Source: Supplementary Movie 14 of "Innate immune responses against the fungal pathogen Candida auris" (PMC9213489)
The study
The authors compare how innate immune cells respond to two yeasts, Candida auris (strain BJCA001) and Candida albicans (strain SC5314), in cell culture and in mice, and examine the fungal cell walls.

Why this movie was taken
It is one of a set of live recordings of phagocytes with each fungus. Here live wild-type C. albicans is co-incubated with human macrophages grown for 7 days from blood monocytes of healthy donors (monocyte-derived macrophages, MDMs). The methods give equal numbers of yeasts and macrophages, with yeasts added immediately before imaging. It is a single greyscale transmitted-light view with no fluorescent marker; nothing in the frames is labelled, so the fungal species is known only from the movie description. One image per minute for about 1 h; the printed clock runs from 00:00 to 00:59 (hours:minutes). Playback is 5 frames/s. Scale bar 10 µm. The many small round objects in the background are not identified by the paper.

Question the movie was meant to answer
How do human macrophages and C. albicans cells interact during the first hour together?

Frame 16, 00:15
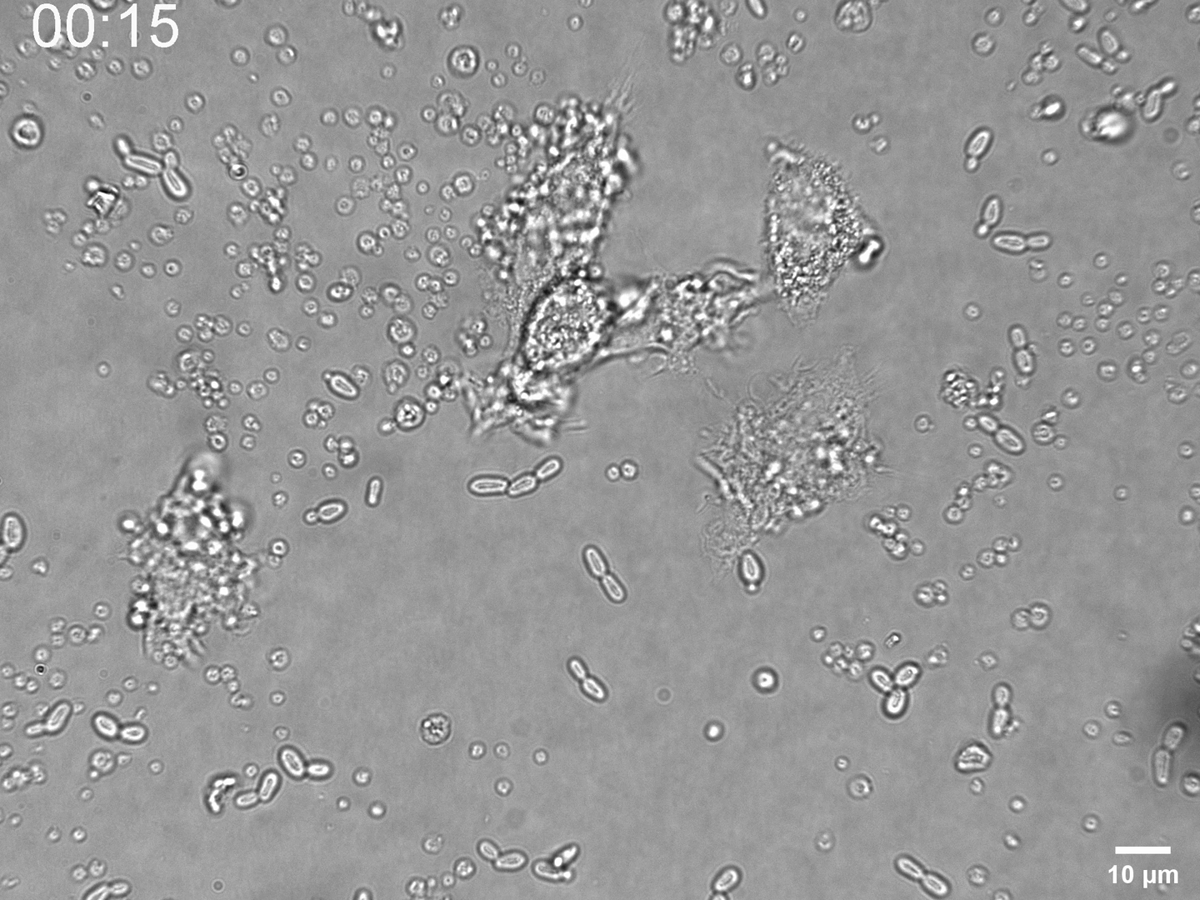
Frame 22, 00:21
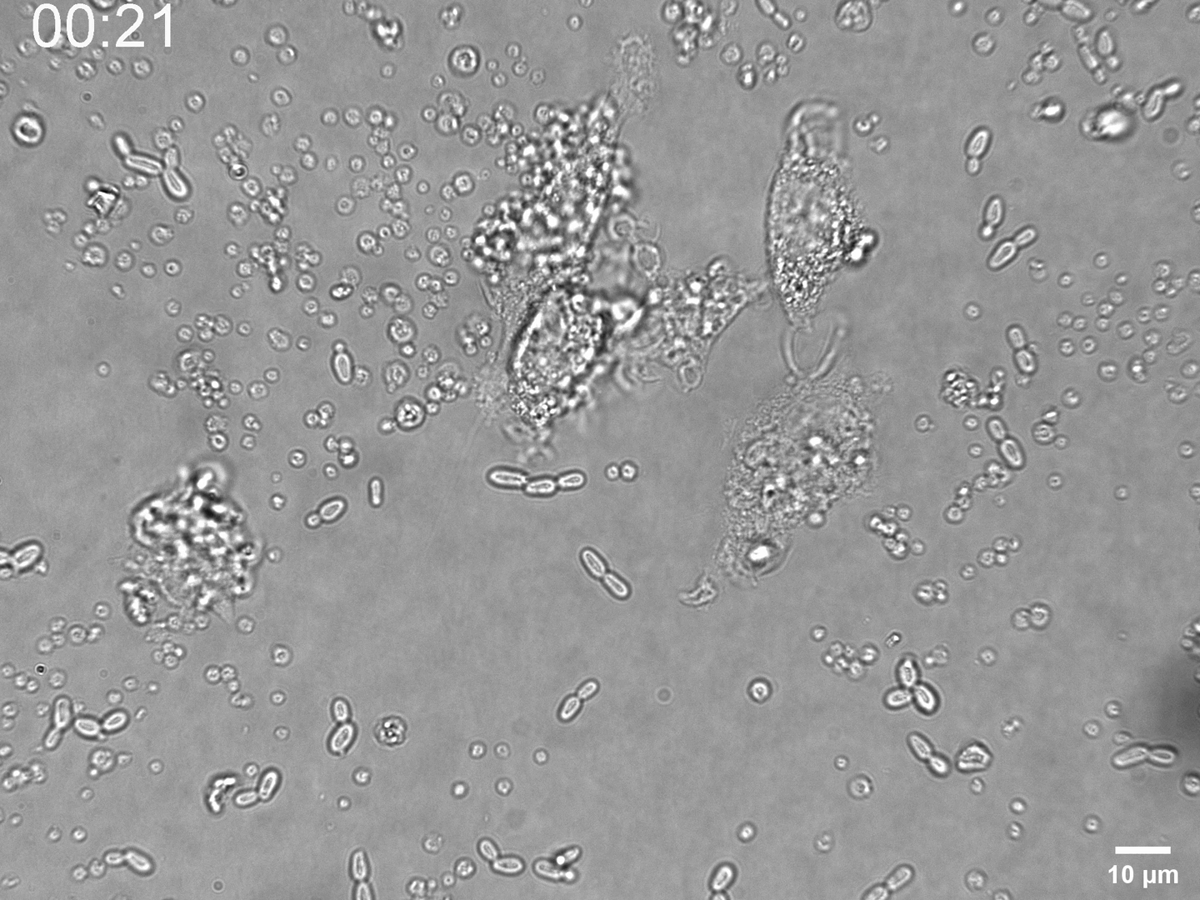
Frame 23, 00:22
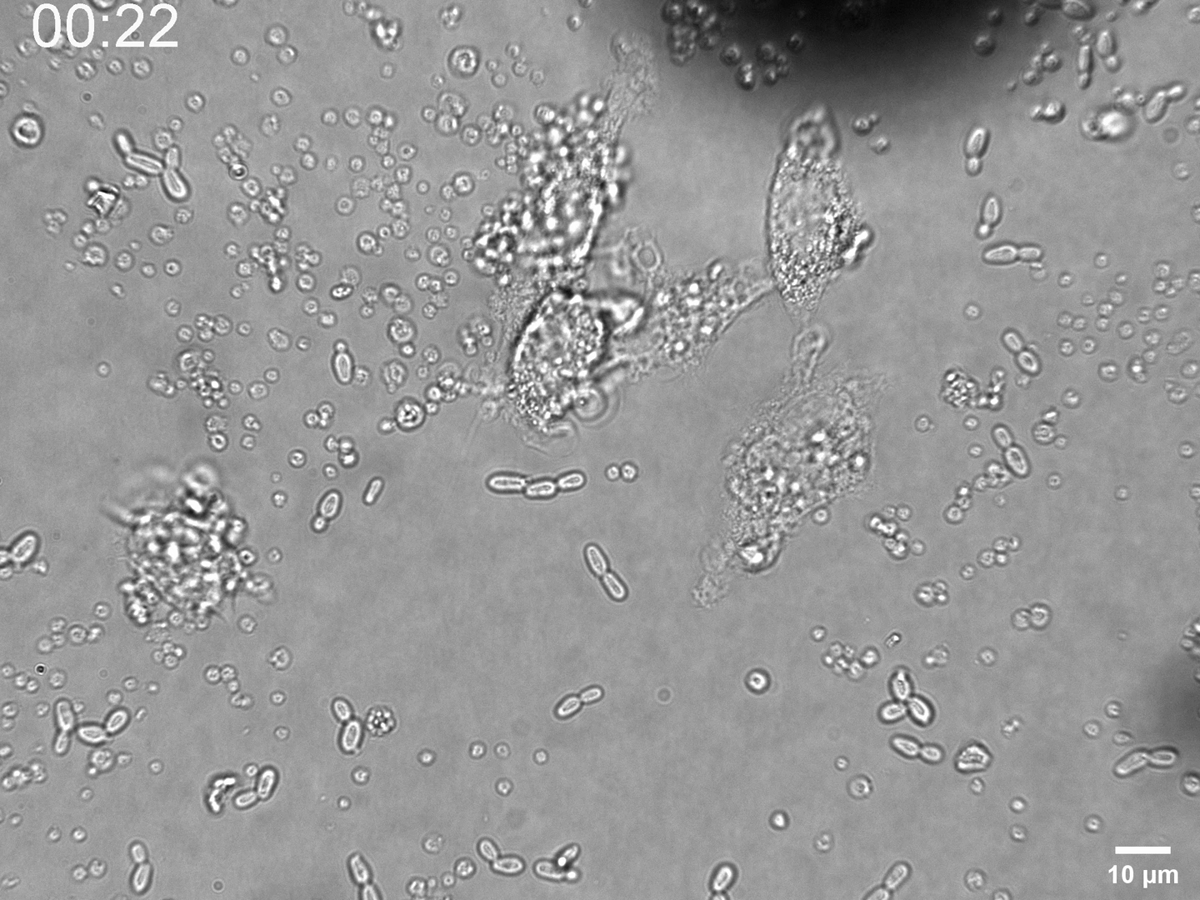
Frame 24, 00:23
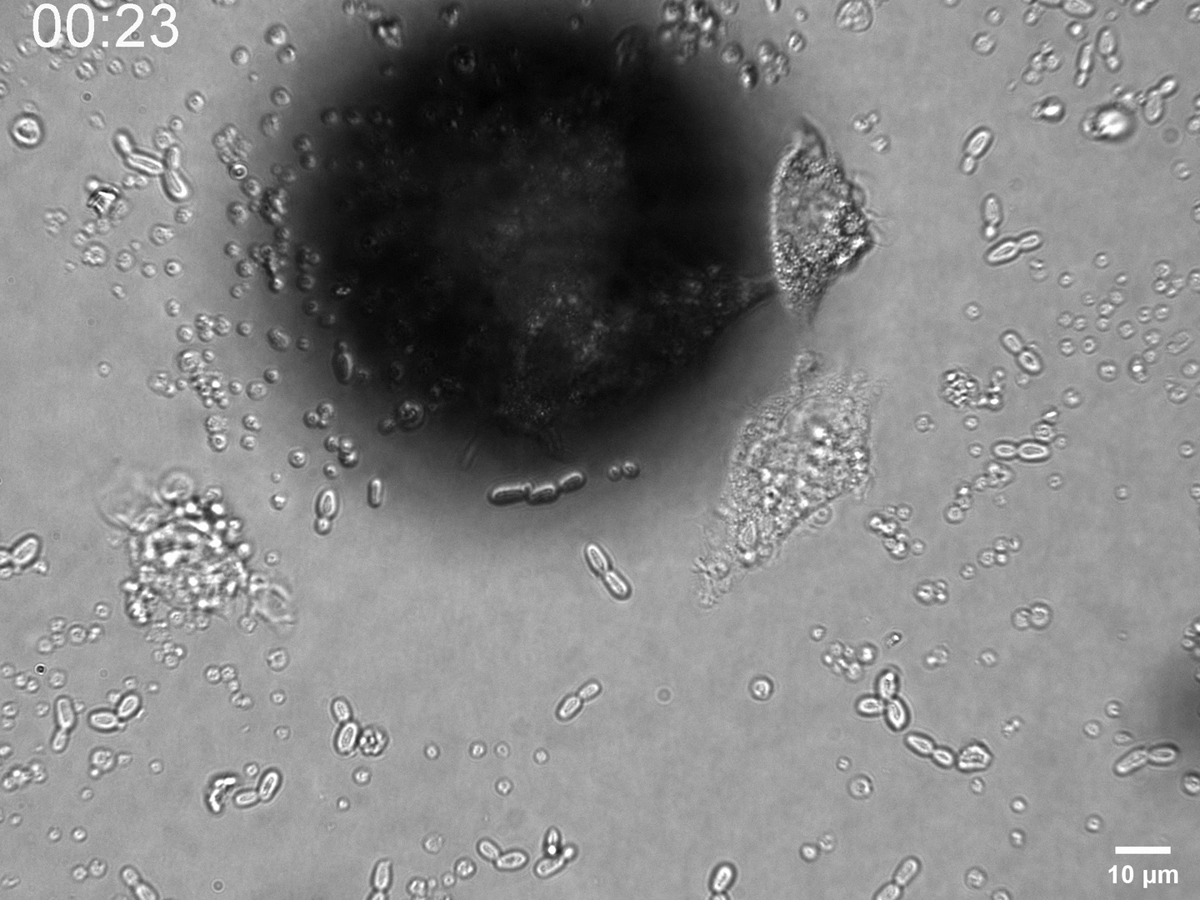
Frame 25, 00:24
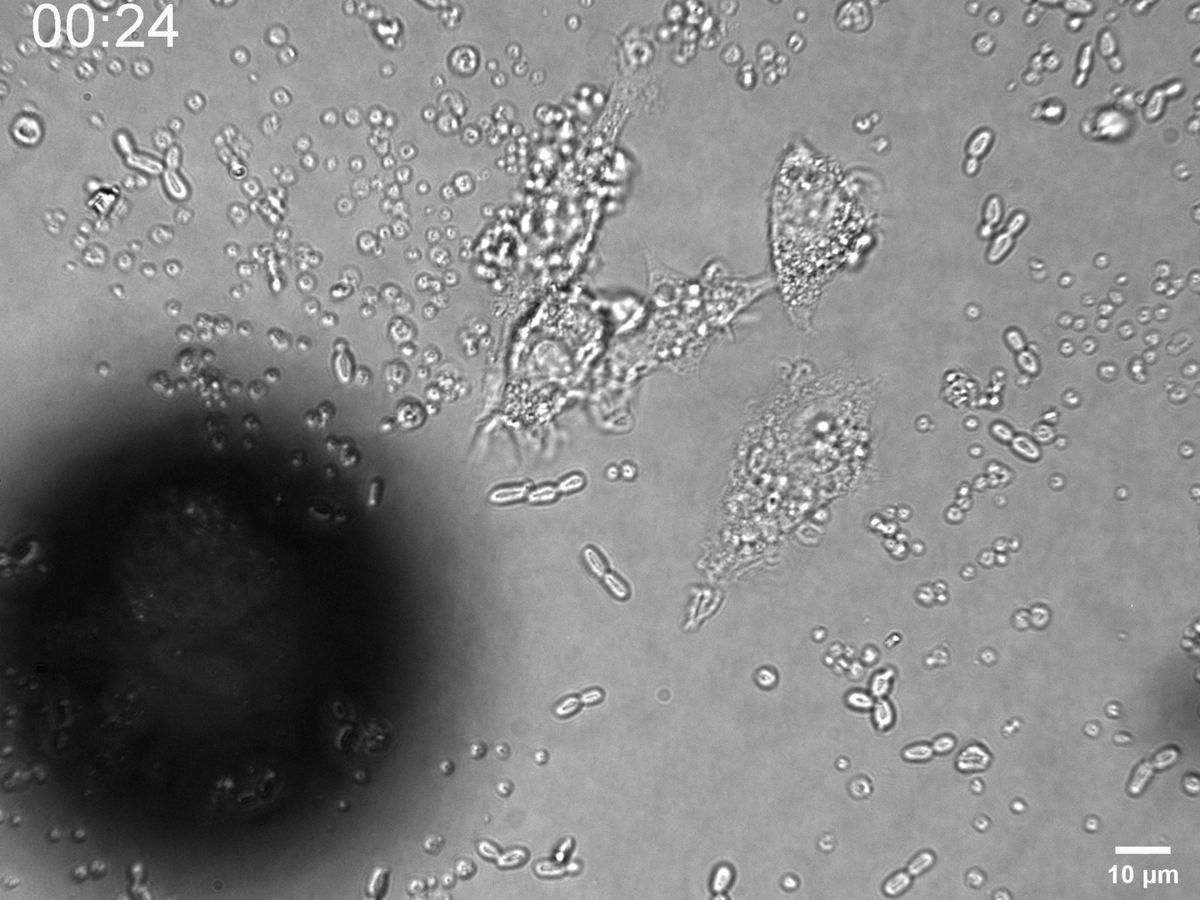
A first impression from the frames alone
A yeast pair stays half engulfed for about 45 minutes and its outer cell may go on budding. Seen: the pair touches at 00:13, then one lobe projects until 00:59 while the other sits in or under the dark margin. Folds rise beside it at 00:17-00:18 and 00:43-00:45 and withdraw. The projecting part looks notched from about 00:55. The spread macrophage covers similar pairs within several minutes. Inference: the cup may stall at the mother-bud neck, and a half-held yeast might still grow outside the phagosome. Firm adhesion without uptake, or a cell-specific defect, would look similar.

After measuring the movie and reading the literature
Yeast pair held at macrophage edge, mislabelled species
One budded yeast pair caught by a human macrophage stayed lodged at the cell's edge for about 45 minutes with one end uncovered; growth of a new bud is not shown, and the paper's own figure says the yeast is Candida auris, not the Candida albicans named in the movie description.

No test in this movie can say whether either yeast cell is inside: it is one unlabelled plane, without wall stain, membrane marker or depth. What can be seen is one long hold, 1 of 4 captures followed.

A macrophage at the upper right touches a flat yeast pair at 00:13 and draws it to its flank. The pair leaves the image plane, becoming a bright core with a dark halo, and swings about for some minutes. From roughly 00:21-00:25 one cell lies at or over the margin and the other points outward, until 00:59. The other three targets followed, a pair, a budded yeast and a chain, were largely covered within about 4-11 minutes by eye. The held pair's outer halo does not fade (no numeric control). A published average for C. albicans yeast in a macrophage line is 5.6 minutes, 98% within 15. The hold is therefore long for this field.

Half engulfment is less secure. The inner cell keeps an outer halo until about 00:40, later blends with cytoplasm, yet stays bright to the end, which also fits two cells stuck outside. I give delayed or incomplete uptake about 50%, adhesion 35%, full enclosure with bulging 15%. A stall at the mother-bud neck is untested, and three of three other necked targets were covered.

Budding is not shown. The outer core's length rises, falls, then gains about 1.1 µm in one minute, far faster than free buds nearby (by eye). Tilt can supply this, since each cell was about 5 µm long when flat. Against tilt, the notched shape lasts through the final six frames; growth keeps about 20%.

One of three other macrophage movies has a similar hold, Movie 13; the others were too sparsely sampled to prove absence.

The source paper counts uptake and, in the passages read, does not mention this event; the inset in Supplementary Fig. 6a covers this cell. That figure does correct the species. It shows the fields of both human macrophage movies (2 of 2) under the opposite species from their descriptions, so this yeast is C. auris by the figure. Germ tubes occur in 3 of 3 opened movies described as C. auris and 0 of 3 described as C. albicans. That the descriptions, not the figure, are exchanged is an inference, about 90%; BJCA001 can have filamentous forms.

Verdict: one real long hold, mechanism untested, of a known kind. The nearest paper opened is PMC3305454; only a single long-held pair is added to it. The species discrepancy is the more useful result.

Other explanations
1. Firm adhesion with both cells outside, about 35%. For: both lobes stay bright; the pair swings freely at frames 16-21; inner halo visible to about frame 41. Against: later merging with granular cytoplasm, though overlap in projection looks the same.
2. Both cells enclosed and bulging the surface, about 15%. For: thin ruffles beyond the outer tip at frames 57-59. Against: strong outward halo then too (-64 to -74); but the comparison cells are flatter, so thickness confounds this.
3. Low activity of this macrophage: not excluded. It ruffles throughout, but no other capture by it was followed.
For the notch and length: tilt or focus about 70%, new bud growth about 20% (the shape persists for 6 frames; free yeasts bud in the same field), a superimposed granule about 10%.

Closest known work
Nearest paper OPENED: PMC3305454 (passages): C. albicans yeast engulfed by J774.1 macrophages in 5.6±0.3 min, 98% within 15 min; glycosylation mutants 13.5-14.4 min. Same: video timing of engulfment. Differs: our single pair exceeds 45 min, in a primary human macrophage, and is probably C. auris. Left as new: only one long-held short budded pair, with no mechanism.
Not opened, search-result text only: PMC3022777, Dictyostelium with two-lobed necked particles, force at a concave region can divide a particle; closest to the neck idea, but an amoeba. PMC5897098, frustrated phagosomes on long C. albicans hyphae with an F-actin cuff. PMC3430864, partial engulfment of hyphal C. albicans. PMC9589029, uptake timing depends on fungal cargo.

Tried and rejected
Outline length as a test for growth: rejected, since it rose, fell and jumped within one minute, though its last six-frame plateau is unexplained. Blob fits at frames 14-15 ignored because the pair was then flat and ring-like. Halo contrast was measured only for the held pair; controls were judged by eye, a gap that could not be filled with no calls left. Distance of the tip from the macrophage margin was not measured because the edge ruffles. Other pairs in Movies 11 and 12 were not followed frame by frame. Neck as a sufficient cause: rejected by the three covered necked targets.

